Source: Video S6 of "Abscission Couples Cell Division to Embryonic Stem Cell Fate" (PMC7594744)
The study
The authors culture mouse embryonic stem (ES) cells, start their exit from naive pluripotency by removing the 2i/LIF factors (leaving plain N2B27 medium), follow single cells by live imaging, and test whether the last step of division, when the cytoplasmic bridge between sister cells is cut, has a role in that exit.

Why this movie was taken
It is part of a laser experiment. About 5 h after 2i/LIF removal, a tubulin bridge joining two sister cells was cut with a pulsed laser, and the field was then followed. Cells grow on laminin. Green is REX1-GFP, a short-lived reporter of the naive state made from the endogenous Rex1 locus; magenta is GAP43-mCherry, which outlines cell membranes. The tubulin dye used to find the bridge is not shown. Single panel, confocal, one Z plane, one frame per hour, 60 frames; no clock is printed. Scale bar 10 µm. The ablated pair is not marked in the frames.

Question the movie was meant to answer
After the bridge is cut, how do the cells behave, and what happens to REX1-GFP level over time in them and their progeny?

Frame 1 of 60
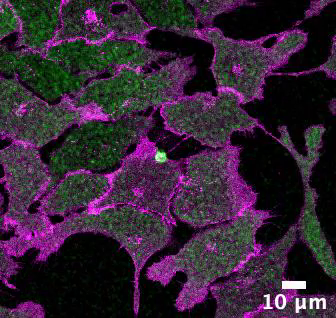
These mouse ES cells are about five hours out of 2i/LIF, early in their exit from naive pluripotency. The 2i inhibitors (of MEK and GSK3) and LIF normally sustain the naive transcription network. Once they are gone, that network winds down over roughly a day or more, and because REX1-GFP turns over quickly, its level should follow Rex1 activity closely. After mitosis, sister cells stay joined by a microtubule-filled bridge until ESCRT-III machinery severs it. Cutting one bridge by laser asks whether that separation itself promotes exit.

Most cells still carry diffuse REX1-GFP, so the naive programme has not been shut down, but levels already differ: several cells in the upper-left group are clearly brighter than the spread cell in the centre. Some of this could reflect cell thickness in the single optical plane. GAP43-mCherry outlines flat, spread cells with broad lamellae and long thin processes, consistent with integrin adhesion to laminin, and its internal clusters are probably Golgi or endosomal membrane. Neighbours touch but leave gaps, so this is a loose sheet rather than a domed colony. The intense round body at the central cell's edge, 4–5 µm across, is probably the laser scar: in the companion ablation movie the pulse leaves a bright ring of the same size where the bridge was. That would make the central cell one likely sister. The fine membrane threads beside the body could belong to the cut pair, but without the tubulin signal the other sister cannot be named.

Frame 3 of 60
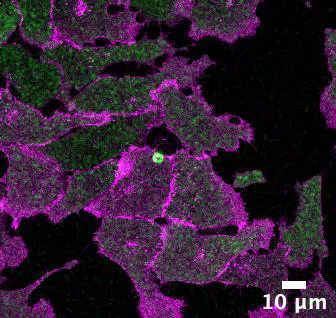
The cells are actively crawling and exchanging contacts, which on laminin probably reflects integrin-based adhesion with actin-driven protrusion at free edges and myosin-driven retraction. The cell below the central one withdraws the long lamella it had held to its left and extends a broad foot away from the sheet. The upper-right cell pulls away from its lower neighbour, and the forked process further right thins to a straight membrane tether, then is lost. That tether formed from a drawn-out process, so it need not be a division bridge. Meanwhile the central cells close ranks, sharing straighter GAP43-lined borders.

REX1-GFP looks weaker in most cells, but it rose in several an hour earlier while the membrane signal now fills cell interiors, so a more basal focal plane could explain much of this. Exit cannot be inferred yet. The central cell remains spread and intact; the round body beside it barely moves as cells rearrange, favouring debris or a laser scar over a living fragment.

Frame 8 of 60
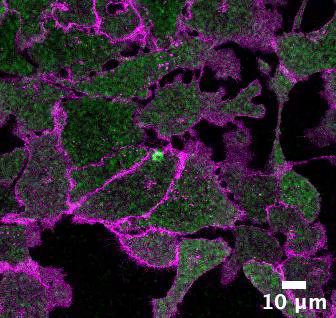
About 12 hours after 2i/LIF removal, the cells are still rearranging, with no clear loss of the naive reporter. REX1-GFP rises and falls across neighbours together, appearing weaker when GAP43 signal fills the cell bodies, which favours focal drift over synchronous Rex1 switching. Differences between neighbours persist, as in the relatively GFP-rich cell above the central group. Exit usually takes longer than this: in related Rex1-reporter ES cells the first low cells appear at about 20 hours [PMC5399622], so retained reporter is unsurprising.

The central cells stay together as their broad, ruffled contact becomes a long, narrow border, probably through cadherin adhesion and cortical tension, although a higher focal plane would also sharpen it. The cells below separate and regroup; one bridges the lower-left gap, then the contact is lost. Other cells crawl into the right-hand space, some drawn into long tethers that cannot be called division bridges. One left-hand cell briefly rounds, possibly for mitosis, but its daughters cannot be traced. The bright body stays put while cells move around it, and weakens just when the plane rises and cell interiors look GFP-richer, as a mark at the substrate should.

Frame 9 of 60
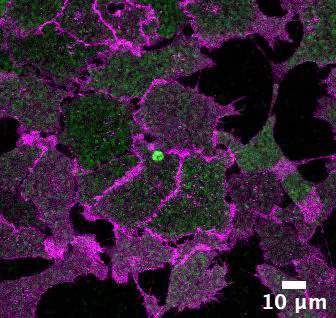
The cells bordering the lower-left gap spread into it within the hour, narrowing it to small openings. The cell at its lower left pushes broad GAP43-rich lamellae toward the central group while the cell above extends downward to meet it. This is probably Rac/Arp2/3-driven protrusion on free laminin. Below the central cells, one neighbour flattens and trails a thin process, and the next withdraws its long foot and fans out with fine spikes. The cell above them seems to retract its forked arm, leaving spiky projections that are probably retraction fibres. The three central cells stay joined along the same borders.

REX1-GFP shows no coordinated fall: the central cells keep it, and the weaker signal in the cell above them accompanies stronger membrane signal, so it may again be focal. The bright body stays fixed and regains its strength as the plane drops toward the substrate, fitting a scar on the dish rather than a living fragment.

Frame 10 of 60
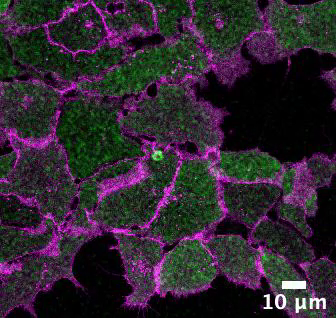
The cells shorten some long extensions, but much of the apparent compaction comes from a higher optical plane, in which thin lamellae drop out of view and borders look sharper; the open area around the sheet hardly changes. One movement looks real. The drawn-out cell right of the central group loses its long upward tether and shortens into a block with a straight GAP43-lined border against the neighbour below. At the tether's other end, membrane gathers into a rounded lobe, as expected if tension recoiled both sides, with actomyosin contraction and cadherin adhesion the probable drivers. At the lower left the lamella seen an hour ago is gone and the lower gap has a smooth, concave edge, although contact persists just beneath the central group. The three central cells stay together, and their left-hand contact widens into a membrane band, probably a tilted or overlapping junction.

REX1-GFP looks stronger in many cells at once as GAP43 sharpens at borders, so a higher focal plane is likelier than reactivation. About 14 hours after 2i/LIF removal, exit is still not evident.

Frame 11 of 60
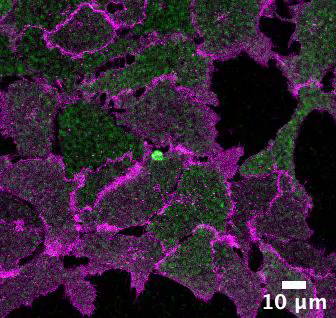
The sheet looks spread again as the plane drops back toward the substrate and thin lamellae return to view, so this is not good evidence for a contractile cycle, although the gaps do narrow a little. Right of the central group, a REX1-GFP-positive cell now spans the gap as a drawn-out column meeting the cells above. It could be the earlier block-shaped cell, its right-hand neighbour or a newcomer; hourly frames cannot settle this. Its breadth and cytoplasmic GFP mark it as a cell body under tension, not a division bridge. Beside it, a GAP43-rich lamella, probably Rac/Arp2/3-driven, pushes between the central group and the GFP-positive wedge at the column's base. Lower-left cells reduce their gap to a slit, while one far-left cell appears large and rounded; its compact GAP43 cluster gives no support for mitosis, when Golgi normally disperses.

The central cells stay together. REX1-GFP looks weaker across many cells as membrane signal fills their interiors, again suggesting a more basal plane rather than coordinated exit.

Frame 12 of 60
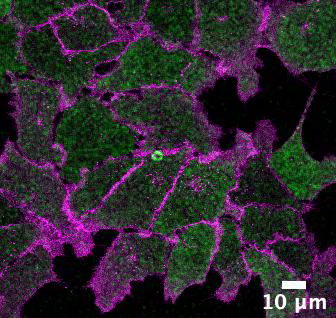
The stretched REX1-GFP-positive cell right of the central group loses its broad hold on the cells above and recoils. Its cytoplasm gathers at the column's base, leaving only a thin GAP43-positive strand tapering toward its former partners. Actomyosin tension probably overcame the upper adhesion. This again shows how migration can produce bridge-like threads without division. The cell's GFP looks stronger, but it has become more compact and probably thicker.

Neighbours protrude into the freed space: one lobe descends from the upper sheet while GAP43-rich lamellae rise beside the central group. At the lower left, the slit opens again to bare substrate, through withdrawal or simply because thin lamellae lie below the higher plane. The large rounded far-left cell no longer has that outline, and no daughter pair is identifiable.

The central cells stay together behind straighter, sharper borders; the wide membrane band narrows, consistent with a tilted or overlapping junction. GFP again looks stronger across many cells as these borders sharpen, so focus remains likelier than reactivation. At about 16 hours after 2i/LIF removal, the naive reporter persists.

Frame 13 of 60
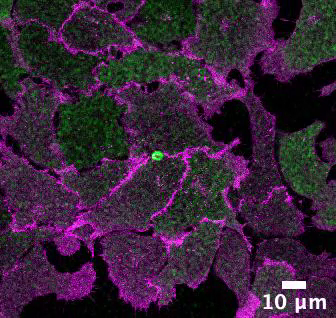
A REX1-GFP-poor cell right of the central group now bridges the gap its neighbour abandoned. It rises as a broad column that meets the lobe descending from the upper sheet, enclosing a pocket of bare substrate. The GFP-rich cell beside it has lost its last thread and shortened into a crescent, so release by one cell and advance by the next fit continued migration. Lower-left cells show GAP43-rich lobes reaching into their gap, and the cell below the central group fans out with a spiky edge. These are probably actin-driven protrusions, although a plane closer to the substrate makes such thin lamellae easier to see throughout the sheet. In the upper right, two neighbours part along one stretch, leaving fine threads that are probably retraction fibres, but stay joined below.

The central cells remain together, though their left-hand border blurs and widens again. REX1-GFP looks weaker across many cells as membrane signal fills their interiors, the now-familiar sign of a more basal plane. Differences between cells persist, with the cell left of centre still GFP-rich, so about 17 hours after 2i/LIF removal coordinated exit remains unsupported.

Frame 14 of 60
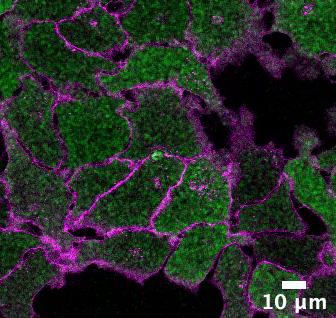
The cells right and below the central group draw their contacts tighter, probably through cortical tension and cadherin adhesion. The cell right of the group shortens from a column into a block with a straight GAP43-lined border, leaving a faint stub that no longer clearly reaches the upper sheet. The cell below the group lies flat along it, shows a smooth, concave margin in place of its spiky front and meets the lower-left cells. This shrinks the old inner gap to a slit, while bare substrate now lies outside that margin.

The plane has risen again, dimming the scar, so thin lamellae may persist below it and the smoother edges may be partly optical. The new lower-left contact looks real.

The central trio stays together, with compact, probably Golgi, GAP43 clusters in two cells and no sign of mitosis. REX1-GFP strengthens broadly as borders sharpen, so focus remains likelier than reactivation. At about 18 hours, the reporter persists, unevenly between neighbours.

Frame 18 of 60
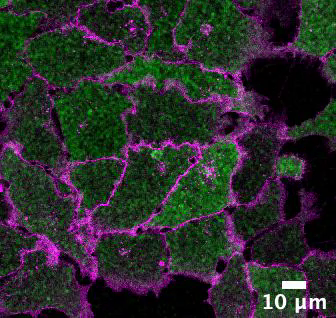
The REX1-GFP-rich cell right of the central group lets go of its neighbours and rounds up. It reaches the upper sheet through a cytoplasm-filled neck, loses that contact within the next hour, then shrinks to a compact GFP-positive profile beside its GFP-poor neighbour. Mitotic rounding is the likeliest reason, since dividing cells lose adhesions and gather into a ball that leaves little of itself in a low plane. Simple retraction or early death remain possible, and no daughters or fragments appear yet. The GFP-poor neighbour meanwhile pulls out a thin strand, then rejoins the upper sheet broadly, splitting the open space.

The central trio stays together without visible division. The left cell shortens and its oblique border steepens as the middle cell widens along the cell above, consistent with junction remodelling. The bright body holds its place as that upper border moves past it, further favouring a scar or debris.

At about 22 hours, REX1-GFP remains uneven: the trio's right-hand cell carries about 1.5 times the typical signal or more, the middle cell stays close to typical, and their lower neighbour looks dimmer than before. With focus still shifting, that dimming is only a hint of asynchronous exit.

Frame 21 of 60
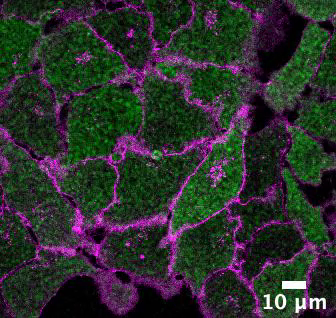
The small REX1-GFP-rich cell right of the central trio probably completes division. Within an hour its compact profile becomes several blunt lobes, as expected if cortical tension drives blebbing late in division. An hour later two GFP-positive cells lie side by side in its place, and by now they have spread into an angular upper cell and a wedge-shaped lower one. Hourly sampling misses the cleavage itself, so a newcomer cannot be excluded, and nothing shows whether a bridge still joins them. Both retain similar reporter, fitting inheritance of the naive state through division.

The GFP-poor neighbour sends a broad lamella to the upper sheet, then withdraws it, while a GFP-positive cell from the far side moves in and narrows the gap. The central trio stays joined and undivided, its right-hand cell still GFP-rich. About 25 hours after 2i/LIF removal, neighbours differ strongly, but no lasting fall in the trio is clear.

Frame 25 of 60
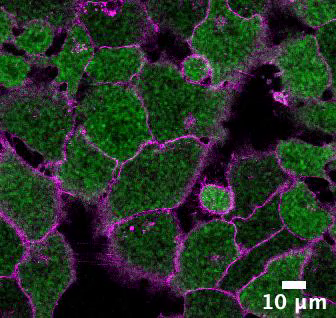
Several REX1-GFP-positive cells round up for mitosis, and this, rather than migration alone, loosens the sheet. The GFP-rich cell at the upper left pulls into a small sphere ringed by fine threads, probably retraction fibres. By now two GFP-positive cells sit side by side in its place, most likely its daughters, though the hourly frames miss the cleavage. The trio's right-hand cell follows: it stays long and anchored until two hours ago, then becomes a sphere with a strong GAP43 rim and loses its compact membrane cluster, as expected if the Golgi disperses at mitotic entry. In other cells, Cdk1-driven loss of adhesions and cortical tension power such rounding. Above the trio, another cell draws in its long tail and rounds, leaving membrane fragments that were probably torn from that tail.

The trio's other two cells stay joined, but the left-hand contacts part and the gap reopens. At about 29 hours, these cells enter mitosis with the reporter still present. Their brightness partly reflects thickness, while the trio's middle cell remains dimmer.

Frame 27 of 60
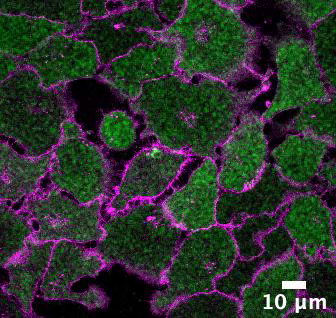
Several neighbours pass through mitosis, each keeping some reporter. The trio's right-hand cell, a sphere at frame 25, is replaced within an hour by two adjacent REX1-GFP-positive cells, which then spread into an upper oval and a lower wedge. These are most likely its daughters, with similar reporter as expected from cytoplasmic inheritance, but any bridge between them is unresolved.

Two left-hand cells also round into spheres with ruffled GAP43 rims, and an hour later spread cells fill their places. The lowest two share a fresh straight border and are a plausible daughter pair. The GFP-rich cell above the trio shrinks stepwise into a detached sphere, probably entering mitosis. The trio's dim middle cell contracts behind a strong membrane rim, opening gaps around it; this could be early rounding. The small round cell above the trio instead shrinks and leaves the plane without visible daughters, so mitosis there is now less certain.

At about 31 hours, division alone has not abruptly extinguished REX1-GFP.

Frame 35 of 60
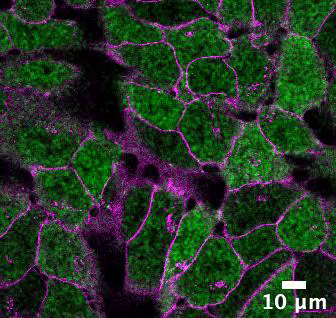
Divisions hand reporter on to separate families, so neighbours stay different without any culture-wide loss. The REX1-GFP-rich sphere above the trio gives way within an hour to two equally GFP-rich cells, which spread and stay bright. The trio's middle cell, the one over the bright body, is replaced in the same hour by two cells, supporting the early rounding suggested before, although hourly sampling misses both cleavages. One daughter stays over the body and the other spreads to its lower left, beside the trio's undivided lower neighbour. Both start near the level of a typical cell and slip to roughly 60–75% of it within three to six hours, possibly the start of Rex1 decline after division. The current higher plane catches only part of these flat cells, so it cannot settle this. The trio's right-hand pair keeps its reporter, the wedge now a tall column at about twice the typical signal.

The added progeny crowd the sheet, and cells draw into columns and polygons with straight cadherin-type borders. Gaps nearly close, then seem to reopen, partly because thin lamellae leave the plane. The bright body, visible again in several of these hours, disappears in this higher plane, fitting a substrate-level scar. At about 39 hours, exit looks asynchronous at most.

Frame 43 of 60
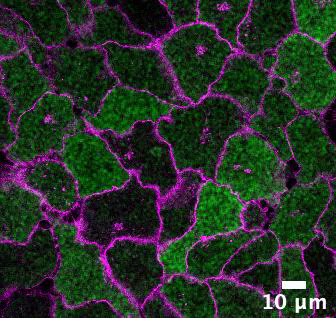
REX1-GFP now falls cell by cell, the first convincing sign of exit. The two daughters of the trio's middle cell drop from about 70–80% of the typical level to roughly half or less within a few hours, while the column beside them stays near twice typical. The substrate-level scar comes back into view, clearest about three hours ago, so part of the general dimming reflects a lower plane. Focus and bleaching cannot explain the widening gap between neighbours in the same plane, so Rex1 transcription is probably falling and the short-lived reporter clearing; GFP half-life in a comparable Rex1 reporter line is just under 2 hours [PMC5399622].

The trio's lower neighbour, between this pair and the column, scatters its GAP43 cluster into puncta and rounds up. An hour later, two small profiles lie in its place and spread into a narrow cell and a broader lower one, both moderately GFP-poor, most likely daughters. The dim cell right of the column also scatters its cluster, rounds behind a strong rim and is now a lumpy profile, probably in mid-division.

Spreading and division close nearly all gaps, giving a confluent, epithelial-like sheet. At about 47 hours, exit is clearly asynchronous. The falling pair comes from the cell over the presumed cut, but some cells at the sheet's upper and right edges are at least as GFP-poor, so the cut need not be the cause.

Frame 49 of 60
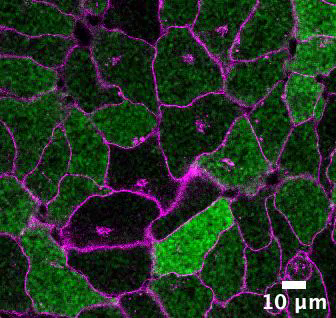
Exit deepens in some cells and not others, so the sheet becomes a patchwork of Rex1 states. Left of the REX1-GFP-rich column lie four GFP-poor cells from two families. The upper two, descended from the trio's middle cell, lose most of what remained, falling to about a fifth to two-fifths of the typical level in the last few hours. The narrow and lowest cells, daughters of the trio's lower neighbour, lag at around half to two-thirds. Neighbours in the same plane keep theirs, favouring Rex1 silencing and GFP clearance over bleaching or focus. The column meanwhile shortens into a compact block and brightens by more than half. That gain could reflect thickness, but its persistence suggests Rex1 is still active there. GAP43 bands between the GFP-poor cells look broad, probably tilted or overlapping junctions.

Division continues at different reporter levels. A left-hand cell with scattered GAP43 puncta rounds up, and two cells then spread in its place. At the upper right, a GFP-rich cell shrinks and is replaced by a GFP-positive pair. The lumpy cell right of the column gives way to two dim cells, completing its division.

At about 53 hours exit remains asynchronous. A nearly reporter-free cell at the sheet's upper edge shows that it is not confined to the cells around the presumed cut.

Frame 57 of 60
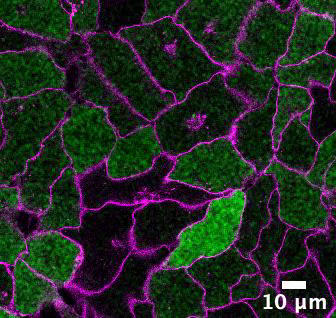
The Rex1-low state spreads through the whole four-cell patch and persists. The two upper cells, from the trio's middle cell, stay almost reporter-free with no sign of return, while the narrow and lowest cells, from its lower neighbour, complete their later decline, from around half the typical level to about a quarter to a third. The REX1-GFP-rich cell beside them remains by far the brightest, at more than three times typical, without dividing. Sharing the same plane and neighbours, these cells probably differ in cell-intrinsic Rex1 activity, although bleaching may add to the gradual dimming of the upper-right cells.

The GFP-poor cells still remodel their contacts. Where their corners met beside the bright cell, a short border opens between the narrow cell and the lowest one, as in junctional neighbour exchange. The narrow cell rounds out, the left one extends downward, and the uppermost stretches sideways with its GAP43 cluster. Broad membrane bands sharpen as they shift, supporting tilted junctions.

At the lower left, a GFP-positive cell with scattered GAP43 puncta is replaced by two small cells that spread with similar reporter, probably daughters. At about 61 hours, division still does not by itself extinguish REX1-GFP.

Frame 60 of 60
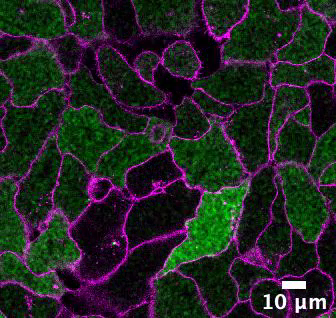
Three dim or reporter-free cells round up and probably divide in a staggered wave, and the Rex1-low state passes through division. The uppermost of the four REX1-GFP-poor cells contracts into an oval with a strong GAP43 rim, then shrinks. By now a small sphere and a spreading block, both nearly reporter-free, lie in its place. They are probably daughters, though the hourly frames miss the cleavage and the sphere could be dying. Above them, one dim cell scatters its GAP43 cluster and rounds, and its neighbour follows an hour later. Paired profiles now replace each, with gaps around the later pair. The border between the narrow and lowest GFP-poor cells lengthens, continuing their neighbour exchange.

The GFP-rich cell stays brightest without visibly dividing. At about 64 hours, exit is heritable but uneven. The dividing reporter-free cell belongs to the line that began over the bright body, probably the cut site, so a probable target line has divided twice and left the Rex1-high state. The other half of the patch comes from an adjoining cell that became just as GFP-poor, and a reporter-free cell sits at the sheet's upper edge, so without the pair marked or uncut controls, faster exit after the cut cannot be concluded.

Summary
Removing 2i/LIF takes away support for the naive network, and short-lived REX1-GFP reports how that network runs down in each cell. From about 5 to 22 h (frames 1–18), these ES cells crawl on laminin, make and break contacts, and keep uneven but persistent reporter. Shared rises and falls in signal, and much of the apparent spreading and compaction, are focal.

From about 23 to 39 h (frames 19–35), cells round up and are replaced by likely daughter pairs with reporter similar to each other, so division passes on the Rex1 state without abruptly ending it. The progeny crowd into a nearly confluent, epithelial-like sheet.

From about 42 to 61 h (frames 38–57), exit becomes convincing but asynchronous. Two daughters of one cell fall first, then two daughters of its neighbour, probably through Rex1 silencing and GFP turnover, while an adjoining cell stays more than three times as bright as a typical cell. To about 64 h (frame 60), the low state persists and apparently passes through another division. In a related Rex1 reporter line, levels become heterogeneous by 25 h and most cells are dark by 48 h [PMC5399622]; here many cells still carry reporter at 64 h.

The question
This movie answers it partly. The fixed bright body beside the trio's middle cell (clear to about frame 15, then in and out of focus until about frame 46) is probably the laser scar: in the companion ablation movie the pulse leaves a ring of the same 4–5 µm size on the cut bridge. If so, the middle cell was probably one of the targeted sisters. It survives, keeps near-typical reporter until about frame 23, and probably divides at frames 27–28. Its two daughters slip below typical by frames 31–34, fall to about half or less around frames 38–43 and are nearly reporter-free from about frame 52. One apparently divides again at frames 58–60. Cutting therefore seems not to block division, and this line goes on to exit.

However, the other sister is unidentified, the bridge and midbody are unseen, and hourly single-plane frames miss the cleavages. An adjoining line becomes just as GFP-poor, and some cells at the sheet's edges were already GFP-poor when this line's fall began. The study's description also says that cut cells keeping the midbody exit on the timing of uncut controls, so the midbody's fate matters and cannot be read here. Without controls in this movie, it cannot show that cutting caused or accelerated reporter loss.

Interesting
First, the brightest cell, probably a daughter of the trio's right-hand cell, shows no division from frame 27 to 60, about 33 h, while neighbours divide. Slow cycling could accompany resistance to exit, or let stable product accumulate. I am fairly confident of its identity. FUCCI with nuclear tracking and NANOG staining would test this.

Second, the four-cell reporter-poor patch beside it comes from two different mothers, the middle cell (dividing at frames 27–28) and its lower neighbour (frames 38–39), with each pair of sisters falling roughly together and the second pair later. Sister similarity fits inheritance of a Rex1-declining state; the spread to a second family could be a shared local signal such as FGF, or coincidence. Whether the two mothers were themselves related is unknown. Barcoded or photoconverted lineages and mosaic FGF-receptor loss would separate these.

Third, a migratory, gap-filled sheet becomes confluent with straight borders and apparent neighbour exchange before the deepest reporter loss. Crowding or cadherin contact might promote exit, but the timing could be coincidental. My confidence in a causal link is low. Varying density, micropatterning and E-cadherin perturbation while following REX1-GFP would test it.

